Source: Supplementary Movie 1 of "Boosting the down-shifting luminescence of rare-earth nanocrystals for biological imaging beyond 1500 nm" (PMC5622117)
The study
The authors make erbium-based nanocrystals (NaYbF4 core doped with Er and Ce, inert NaYF4 shell, polymer and PEG coating) that emit near 1550 nm under 980 nm light, and test them as an injected contrast agent for imaging blood vessels in living mice.

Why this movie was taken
It is the in vivo brain test. An anaesthetised male C57Bl/6 mouse, head hair removed, is imaged through intact scalp and skull. The nanocrystals (200 µl, 28 mg/ml) are injected into the tail vein as recording starts. Single panel; brightness is 1500–1700 nm emission from the nanocrystals, so it reports where the probe is. There is no second marker. Exposure 20 ms, one image about every 39 ms (25.6 frames/s), about 41.8 s in total. The printed clock is in seconds; many file frames are repeats, so go by the clock. No scale bar or vessel labels; the stated camera field is 25 × 20 mm (whether the movie is cropped is not stated).

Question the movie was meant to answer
When and where does the injected probe appear in the vessels of the head, and how does the signal change over time?

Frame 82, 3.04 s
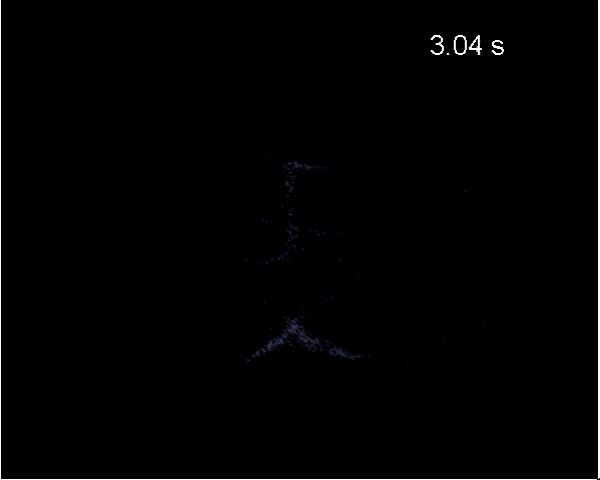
The system is the blood supply of a living mouse's head, seen through intact scalp and skull. Blood from the tail vein returns to the right heart, crosses the lungs, and is pumped through the carotid and vertebral arteries into the brain. After the capillaries it collects in cortical veins and dural sinuses: the superior sagittal sinus along the midline and the paired transverse sinuses behind it. In mice the front of the sagittal sinus also runs rostrally to a T-shaped confluence with the rostral rhinal veins (PMC10944460). The PEG-coated nanocrystals should stay in plasma at first, so they report arrival and mixing of blood, not neuronal activity.

The head's vessels stay dark for about 2.8 s, then probe appears and brightens from frame to frame. The probable confluence and transverse sinuses cross detection first, near 2.9 s; by 3.04 s the rostral midline sinus, one cross-vessel at its front end (probably a rostral rhinal vein) and hints of cortical veins have joined. If these are veins, the leading blood has already crossed lungs and brain capillaries. Wide, superficial sinuses should cross detection first, so arteries may hold probe unseen. The midline's gap before the caudal confluence could be weak signal or later filling. Flow direction is not visible.

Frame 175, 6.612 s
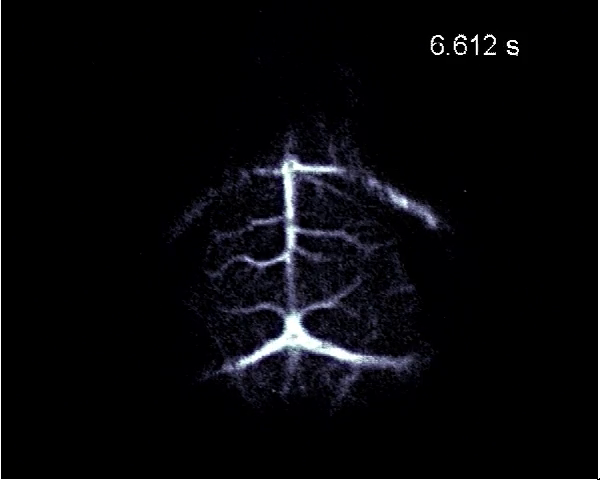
Probe-rich blood fills the head's superficial venous drainage. Signal surges until roughly 4.9 s and then keeps climbing more slowly: by 6.612 s the unsaturated cortical veins gain about another tenth to a fifth and the caudal midline sinus about a quarter. No dip follows, so supply is sustained, probably because injected probe is still arriving while some recirculates.

Filling is not simultaneous. The confluence, rostral midline sinus and main cortical tributaries reach half their 6.6 s level by about 3.5 to 3.7 s, whereas the caudal midline sinus, the far end of one transverse sinus and the brighter oblique rostral vessel take until about 4 s. The caudal midline stretch therefore fills later as well as staying dimmer; a narrower lumen, thicker tissue or slower-draining inflow could contribute. The oblique vessels, possibly veins near the orbits, may drain slower tissue outside the brain; the second of the pair becomes faintly visible after 4 s.

Twice, at 3.88 and 5.32 s, the whole head jerks caudally by about 0.2 mm if the field is uncropped and returns within about 0.2 s, as a breath could do.

Faint haze over the cortex probably comes from unresolved small vessels. The sinuses' apparent thickening is likely saturation and scatter, not dilation.

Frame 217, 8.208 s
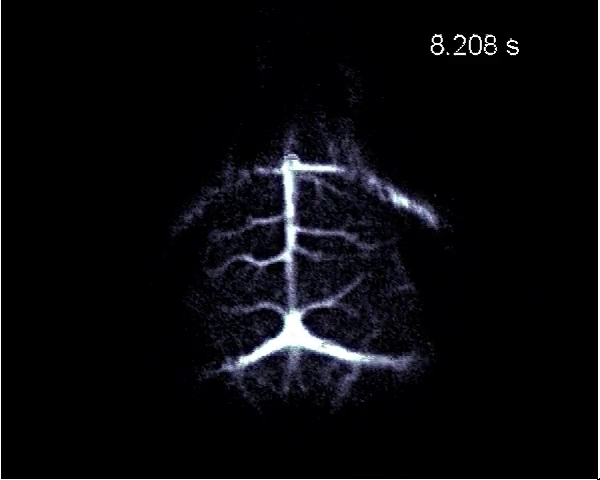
Probe keeps building up in the cerebral veins from 6.612 to 8.208 s. The unsaturated cortical tributaries brighten by roughly a tenth and the dim caudal midline sinus by more than a quarter, while the rostral sinus and confluence change little because they are nearly saturated on the display. The same vessels are filled, no new major vessel appears and there is no washout.

A short bolus would be expected to peak and fall before settling, so this slow climb suggests that probe is still entering the circulation, from continued injection or slow clearance of the tail vein, on top of recirculation. A change in illumination or camera response could also contribute; the movie cannot separate these.

The cortical haze brightens along with the veins, and the veins keep distinct edges. Filling of unresolved microvessels explains this without leakage, although slow leakage cannot be excluded.

The head makes another caudal jerk of nearly 0.2 mm, if the field is uncropped, at 6.76 s. It follows the previous one by about 1.4 s, the same gap as before, so a breathing rhythm of about 40 per minute is plausible.

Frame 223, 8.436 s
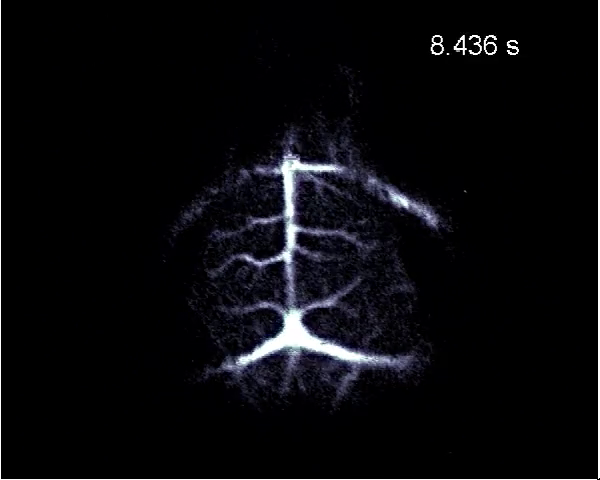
The mouse's head makes another quick jerk while its veins stay filled. Between 8.208 and about 8.36 s the rostral vessels, cortical tributaries and confluence all move caudally by nearly 0.2 mm if the field is uncropped, and by 8.436 s they are back. The confluence travels almost as far as the rostral junction, so the whole head slides rather than nodding.

This is the fourth such jerk, about 1.6 s after the last and 1.4 to 1.6 s apart throughout, so it is rhythmic. Breathing is the best explanation: it would be about 40 breaths per minute, slow for a mouse and suggestive of deep anaesthesia, though no chest or breathing trace confirms it.

The midline sinus and its tributaries keep the same branches and nearly the same brightness. Small differences in the faintest branches do not persist and are not evidence of filling or emptying. A quarter of a second says little about clearance or leakage.

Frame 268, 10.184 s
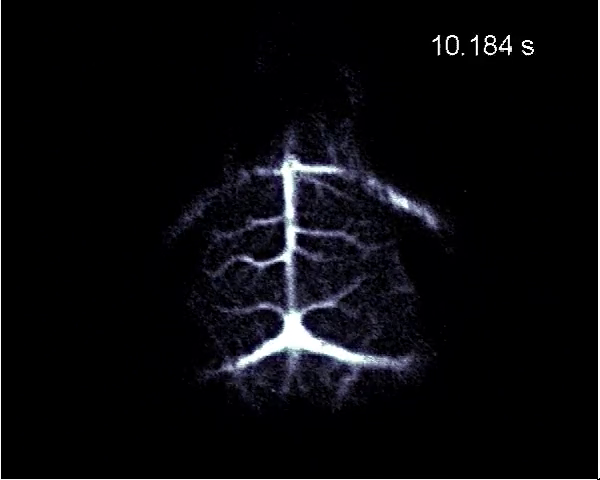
Probe continues to accumulate slowly in the head's veins through 10.184 s. The unsaturated tributaries gain a little under a tenth and the caudal midline sinus slightly more, with no washout, second wave or new major branch. The midline sinus and confluence are too saturated to show it. Only about seven seconds have passed since arrival, around one mouse circulation at most, so probe is probably still mixing, and delivery from the tail may not have ended.

The cortical haze brightens with the veins, which fits filling microvessels and gives no separate sign of leakage. Clearance by liver and spleen usually takes minutes or longer for PEG-coated particles, so little loss is expected yet.

The head jerks caudally again at 9.96 s by about 0.2 mm if the field is uncropped, 1.6 s after the last, and this time the return carries on slightly rostral of where it began. The confluence moves as far as the rostral vessels. A fifth evenly spaced jerk strengthens the breathing explanation.

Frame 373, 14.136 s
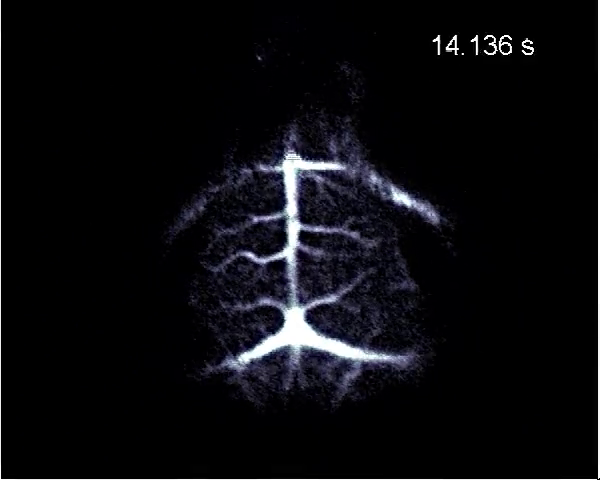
The mouse's head changes position while probe-rich blood keeps filling its veins. From 10.184 to about 10.9 s all vessels slide rostrally by roughly 0.3 mm, if the field is uncropped, and stay there, so this is a shift of posture rather than a recoil. Quick caudal jerks follow at about 12.0 and 14.1 s, now two seconds apart instead of one and a half. If each is a breath, breathing is slowing to about 30 per minute, which would suit deepening anaesthesia.

The caudal midline sinus, tributaries and cortical haze continue to brighten by about a tenth, with no washout or second wave. Some tributaries change abruptly with the head shift, so lighting or focus contributes there, but brightness also creeps up while the head is nearly in place. Probe is probably still being delivered or mixed.

Veins and haze rise together, as expected if the haze is unresolved microvessels sharing the same plasma; leakage is not needed to explain it. Faint vessels caudal to the confluence, probably draining the cerebellum or overlying tissue, remain filled.

The tributaries move with the sinus without consistent widening, so vessel calibre need not be changing.

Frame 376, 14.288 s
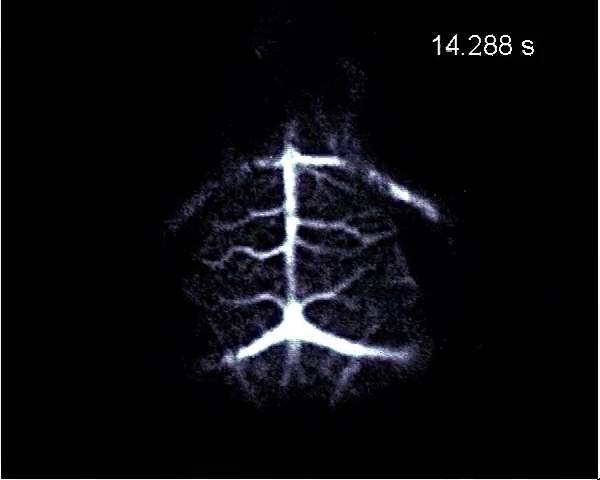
The mouse's head rebounds from a probable breath while its veins stay filled. In about 0.15 s the midline sinus, cortical tributaries, confluence and transverse sinuses all slide rostrally, with a slight sideways drift. If the field is uncropped, the slide is about 0.2 mm, and more than half of it falls in the first 0.08 s. It starts from the caudal jerk that began near 14.06 s and overshoots the position held before, so it is the return half of a two-way movement rather than a separate slide.

The confluence travels as far as the rostral junction, so the whole head moves, as in the earlier jerks. A brief pull and rebound would fit a chest movement under anaesthesia, but nothing here records breathing directly.

Some lateral ends of cortical veins become clearer as the head moves. Because these veins have carried probe for seconds and their trunks do not brighten, this probably reflects focus, motion blur or compression rather than new filling. Probe concentration shows no measurable change, as expected over such a short interval.

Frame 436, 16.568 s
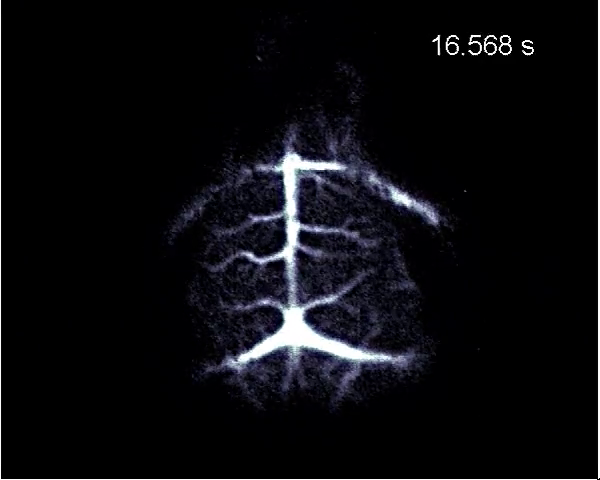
The mouse's head returns from its rebound by about 14.6 s, wanders slightly, then starts another probable breath, while probe keeps rising slowly in its veins. The vessels drift caudally by roughly 0.1 mm, if the field is uncropped, near 15.7 s and creep part of the way back by 16.4 s. At 16.49 s they jerk caudally again with the same small sideways kick as before, and at 16.568 s the return has begun.

This jerk comes 2.4 s after the last. The gaps have lengthened from about 1.4 s to 2.4 s, so breathing, if that is the cause, has slowed from about 40 to 25 per minute. Deepening anaesthesia or an effect of the injection could do this.

As the head settles, the lateral ends of some cortical veins fade again while their trunks stay filled, which supports focus or motion rather than new filling.

Tributaries and cortical haze are both a little brighter than at 14.136 s, without washout or a second wave. They rise together, which fits more probe in shared plasma better than leakage.

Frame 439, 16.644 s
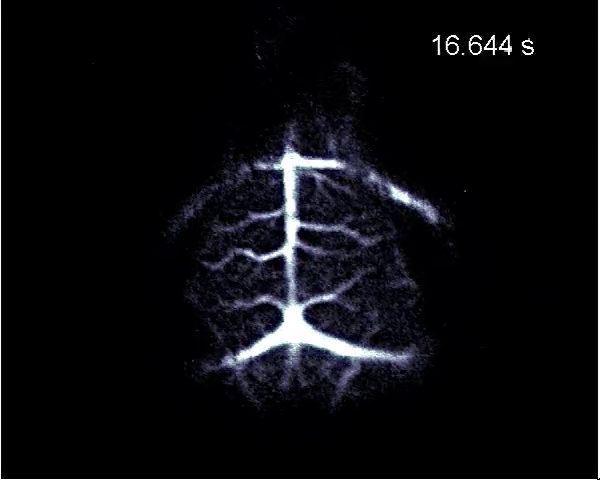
The mouse's head rebounds from the jerk that began near 16.49 s, while its veins stay filled. In under 0.08 s the midline sinus, cortical tributaries, confluence and transverse sinuses all move rostrally by roughly 0.1 mm if the field is uncropped. Their shared direction points to head movement rather than a change in flow or vessel calibre.

The rebound comes about 2.4 s after the previous one, continuing a series of paired pulls and rebounds since the start of filling. That makes an isolated twitch unlikely and breathing the best explanation, at about 25 per minute. This is far below the roughly 135 per minute typical under ketamine and xylazine (PMC10911610), so anaesthesia is probably deep; the anaesthetic used here is not stated.

The forked rostral tributary looks slightly sharper after the jerk than during it. The trunks do not clearly brighten, so motion blur or focus explains this better than new filling.

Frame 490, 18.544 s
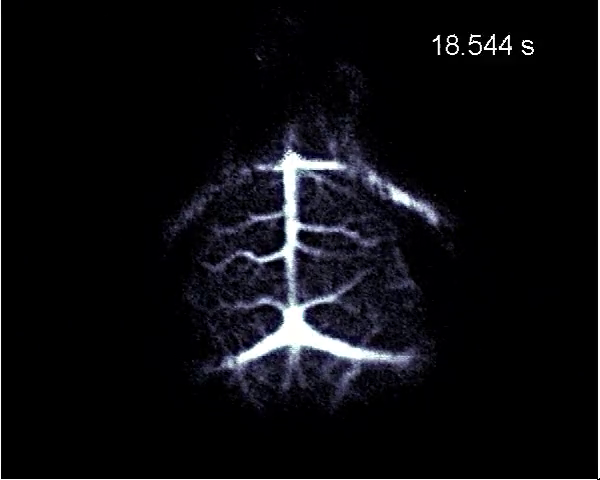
The mouse's head drifts caudally again by under 0.1 mm, if the field is uncropped, while probe continues to build up in its veins. The rostral junction and confluence move by nearly the same amount, so there is no evident tilt. The drift is small and gradual, and part of it wavers back and forth.

No further quick jerk is evident in the 1.9 s since the last one. That is compatible with a breath about every 2.4 s, which would put the next near 18.9 s; its absence then would weaken the breathing explanation.

The distal cortical tributaries and the cortical haze are both roughly a tenth brighter than at 16.568 s, and no vessel washes out. Because veins and haze rise together and vein edges stay distinct, more probe in circulating plasma, or more light reaching it, is likelier than leakage. Saturation hides any change in the main sinuses.

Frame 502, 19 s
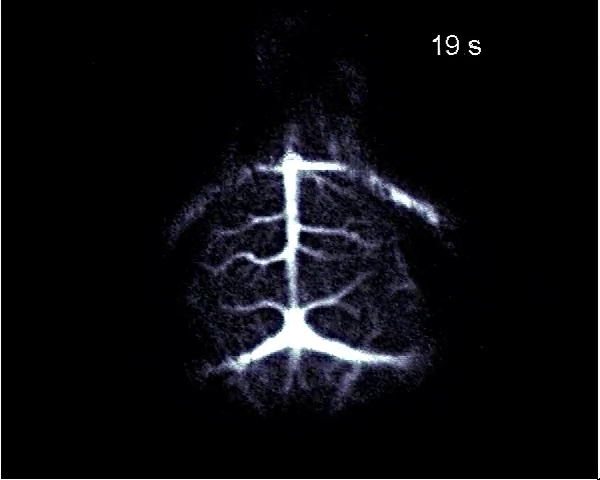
The mouse takes its next probable breath on schedule. From 18.544 to about 18.92 s the whole venous tree moves caudally by roughly 0.2 mm if the field is uncropped, with a small sideways kick, and by 19 s more than half of that has been undone. The confluence moves at least as far as the rostral junction, so the head slides as a whole.

The peak falls 2.4 s after the jerk at 16.49 s, as predicted, and its size and two-way form match the earlier ones. This supports breathing at about 25 per minute, though only a respiratory trace could prove it. The approach was slower than usual, so a drift of posture may be added to the breath.

The forked rostral tributary softens at the peak of the jerk and starts to recover as the head returns, as expected from motion or focus. The midline sinus and tributary trunks neither brighten nor wash out over this half second.

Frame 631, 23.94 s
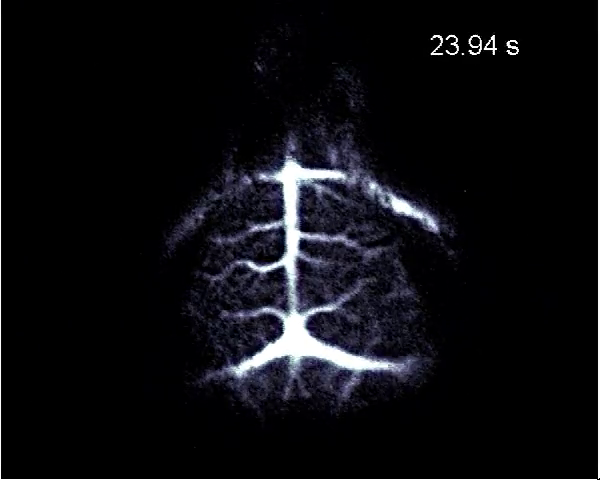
The mouse keeps its slow rhythm of jerks, then its head shifts caudally, while its veins stay filled. After settling by about 19.5 s the vessels hold their position except for a jerk at 21.51 s and a small excursion near 22.4 s. From about 23.2 s they move steadily caudally, reaching roughly 0.5 mm from their earlier position at 23.86 s, if the field is uncropped, and slipping back by 23.94 s. The confluence moves almost as far as the rostral junction.

The fast part at the end, with its sideways kick, comes 2.4 s after the jerk at 21.51 s, which itself followed the last by 2.6 s. The breathing rhythm therefore continues at about 24 per minute, and this jerk falls on top of a slower body or posture movement.

Veins and cortical haze are somewhat brighter than at 19 s, but the rise nearly pauses between about 20.5 and 23 s while the head is mostly steady. Irregular delivery of probe could cause such pauses, as could changes in lighting. No trunk empties, and nothing shows leakage.

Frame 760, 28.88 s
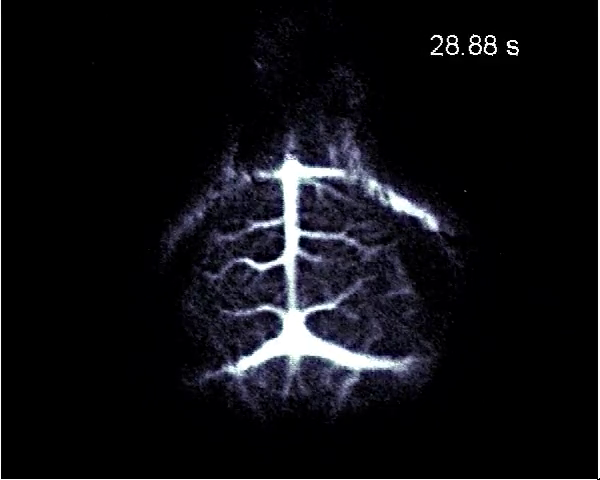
The mouse's head stays in its more caudal position, wandering within about 0.2 mm if the field is uncropped, while its veins continue to gain signal. The vessels recoil rostrally until 24.3 s, swing caudally near 24.9 s, then creep caudally until about 28.1 s before moving rostrally again. The larger caudal shift is not undone, which favours a change of posture over a single breath.

A quick jerk with its sideways kick occurs at 26.30 s, 2.4 s after the one at 23.9 s, so the probable breathing rhythm continues beneath the slower wandering.

Tributaries brighten by roughly a tenth over five seconds, and the cortical haze and the fainter orbital vein by more. A head now lying under different light may explain part of this, but the rise continues a trend present before the shift. Since veins and haze brighten together, more probe in the blood, or more blood in the small vessels, explains them without leakage. The main sinuses are saturated and cannot show it.

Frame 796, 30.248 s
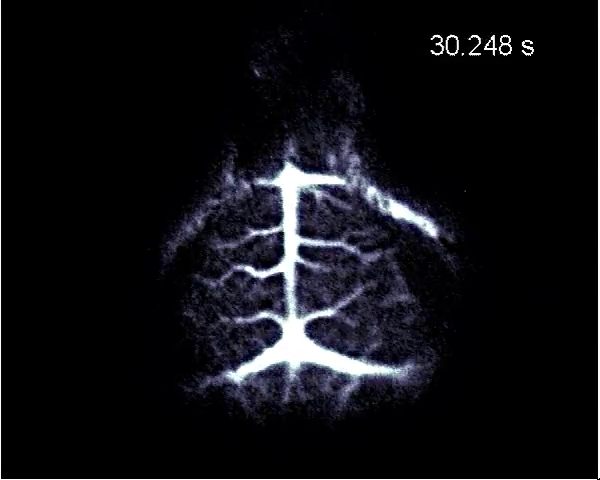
The mouse takes another probable breath, then its head begins to slide caudally, while its veins stay filled. A sideways kick marks the jerk at 28.96 s, 2.7 s after the last; the head rebounds rostrally by roughly 0.15 mm, if the field is uncropped, at about 29.1 s and returns by 29.4 s. From there it creeps caudally, and between 30.172 and 30.248 s it suddenly moves about 0.2 mm further, with the rostral junction, tributaries, confluence and transverse sinuses travelling together.

This sudden slide starts only about 1.2 s after the last jerk, half-way through the usual cycle, and lacks the sideways kick. It is therefore probably not a breath in the same series. A body movement, a twitch, or a pull on the body from handling are possible.

No branch empties. Veins and haze stay slightly brighter than at 28.88 s, continuing the slow rise.

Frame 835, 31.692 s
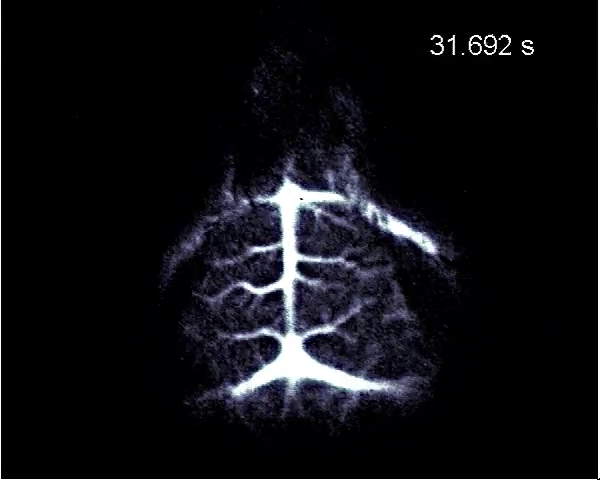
The mouse's head keeps sliding caudally, then partly recoils, while its veins stay filled. The rostral junction and confluence move together: a fast slide of about 0.7 mm by 30.476 s if the field is uncropped, then smaller steps to about 1.3 mm by 31.16 s, peaking near 31.4 s. About half of this is undone by 31.692 s. The slide seen at 30.248 s was therefore only the start of the largest movement so far.

The recoil begins with a sideways kick at about 31.5 s, 2.6 s after the previous jerk, so the probable next breath arrives on time and coincides with the head's release. The slide itself began between breaths, so a body movement, lightening anaesthesia or a pull from handling explains it better than a sigh. Part of the shift remains.

Vessels caudal to the confluence and the ends of the transverse sinuses lose more than half their signal at the peak and partly regain it with the recoil. Because the loss follows position, these veins are probably passing out of the well-lit area rather than emptying. The midline sinus and tributary trunks stay filled.

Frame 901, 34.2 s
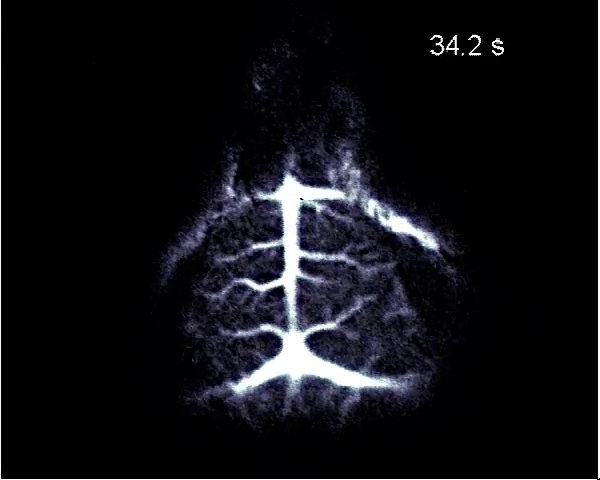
The mouse's head finishes its recoil slowly, with its veins still filled, and ends the interval with another probable breath. From 31.692 to about 33 s the midline sinus, cortical tributaries and confluence creep rostrally together by roughly 0.15 mm if the field is uncropped, then stay nearly still until a small caudal jerk with its sideways kick at 34.2 s. A quick recoil followed by a slow tail would suit relaxing tissue. The recovery remains incomplete, so some change in posture persists.

The jerk comes about 2.7 s after the last, so the rhythm continues at a little over 20 per minute.

The transverse sinus ends and the veins caudal to the confluence become visible again after the recoil, supporting their earlier fading as a lighting effect. Some cortical tributaries are brighter than before the large slide, probably because the head now lies in different light. While the head is still, between about 32.5 and 34 s, veins and haze hardly change, so the slow rise has paused. Neither washout nor leakage is evident.

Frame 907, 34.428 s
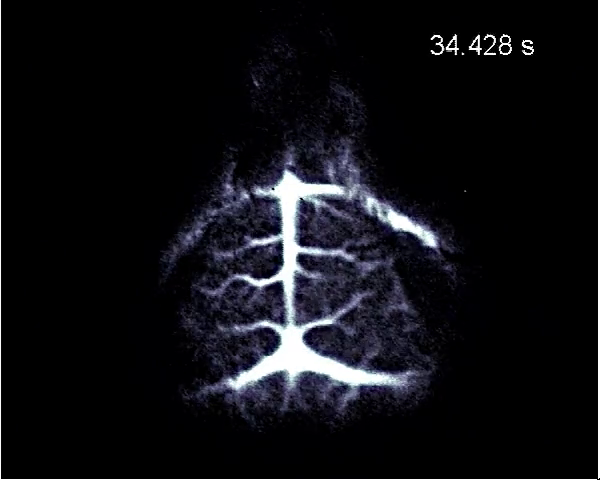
The mouse's head rebounds from the jerk at 34.2 s while its veins stay filled. Over 0.23 s the midline sinus, cortical tributaries and transverse sinuses all move rostrally by nearly 0.2 mm if the field is uncropped. The confluence travels nearly as far as the rostral junction, so this is again a whole-head slide. It ends rostral of where the head rested before the jerk, so some recovery from the large caudal excursion is probably added to the breath.

Its size, direction and speed resemble the rebounds at 14.3 and 16.6 s, and it belongs to the same series of pulls and rebounds.

The veins caudal to the confluence and the thin end of one transverse sinus sharpen, while faint vessels rostral to the junction blur. Because the main trunks hold their brightness, focus, motion or lighting explains this better than blood shifting between veins.

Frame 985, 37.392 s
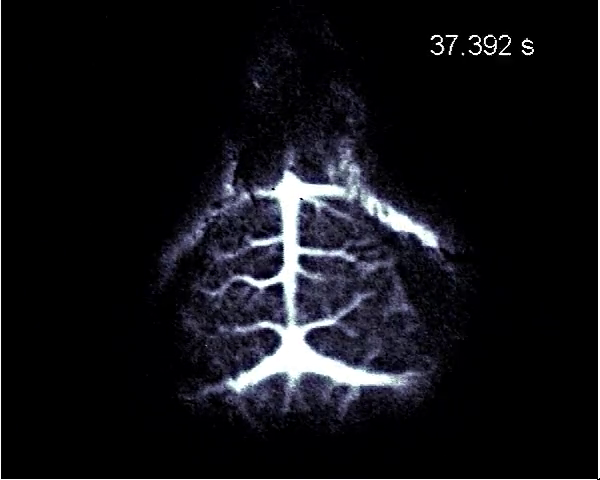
Probe signal resumes its rise while the mouse's head is almost still. By 34.96 s the vessels have slipped back caudally by under 0.1 mm if the field is uncropped, and they then hold within about 0.02 mm to 37.392 s. Over that still period the cortical haze brightens by about a sixth and the cortical tributaries by roughly 5 to 10 per cent. Head movement into stronger light cannot explain this rise.

More probe reaching the plasma, more blood in the cortical vessels, or a change in light source or camera response could. If the jerks are breaths and they are slowing, rising carbon dioxide might dilate brain vessels and add to the signal, but that is a guess. Veins keep distinct edges and brighten with the haze, so leakage is possible but not required.

No jerk has occurred in the 3.2 s since 34.2 s. The gaps have been lengthening since the start, so this is probably a longer pause between slow breaths rather than loss of the rhythm.

Less than half of the last rostral slide is undone, so part of it was a lasting step of posture.

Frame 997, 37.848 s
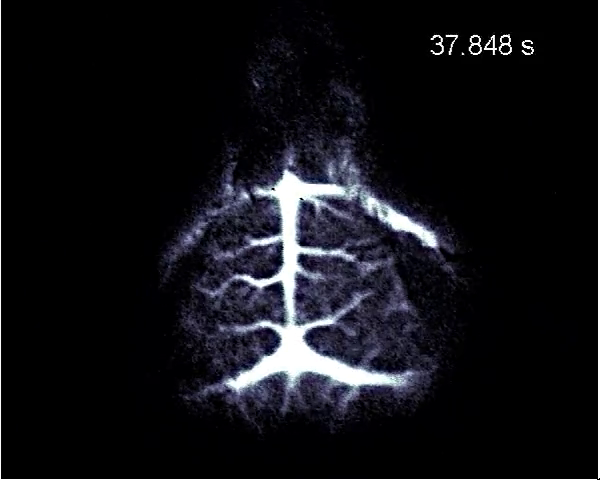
The mouse takes another small probable breath while probe-rich blood keeps filling its veins. At 37.54 s the midline sinus, tributaries and confluence kick sideways and slightly caudally, rebound rostrally by about 0.1 mm by 37.7 s if the field is uncropped, and settle by 37.848 s close to where they were. The whole head moves together.

The movement has the same two-way form and sideways kick as the earlier jerks but is smaller, and it comes 3.3 s after the last, the longest gap so far. The rhythm has therefore slowed from about 40 to under 20 per minute. Deepening respiratory depression is a plausible cause; no breathing trace confirms it.

Fine veins look sharper or softer as the head moves, which fits motion or refocusing. The trunks neither lengthen nor change clearly, so new filling is unlikely. Half a second adds little about clearance or leakage.

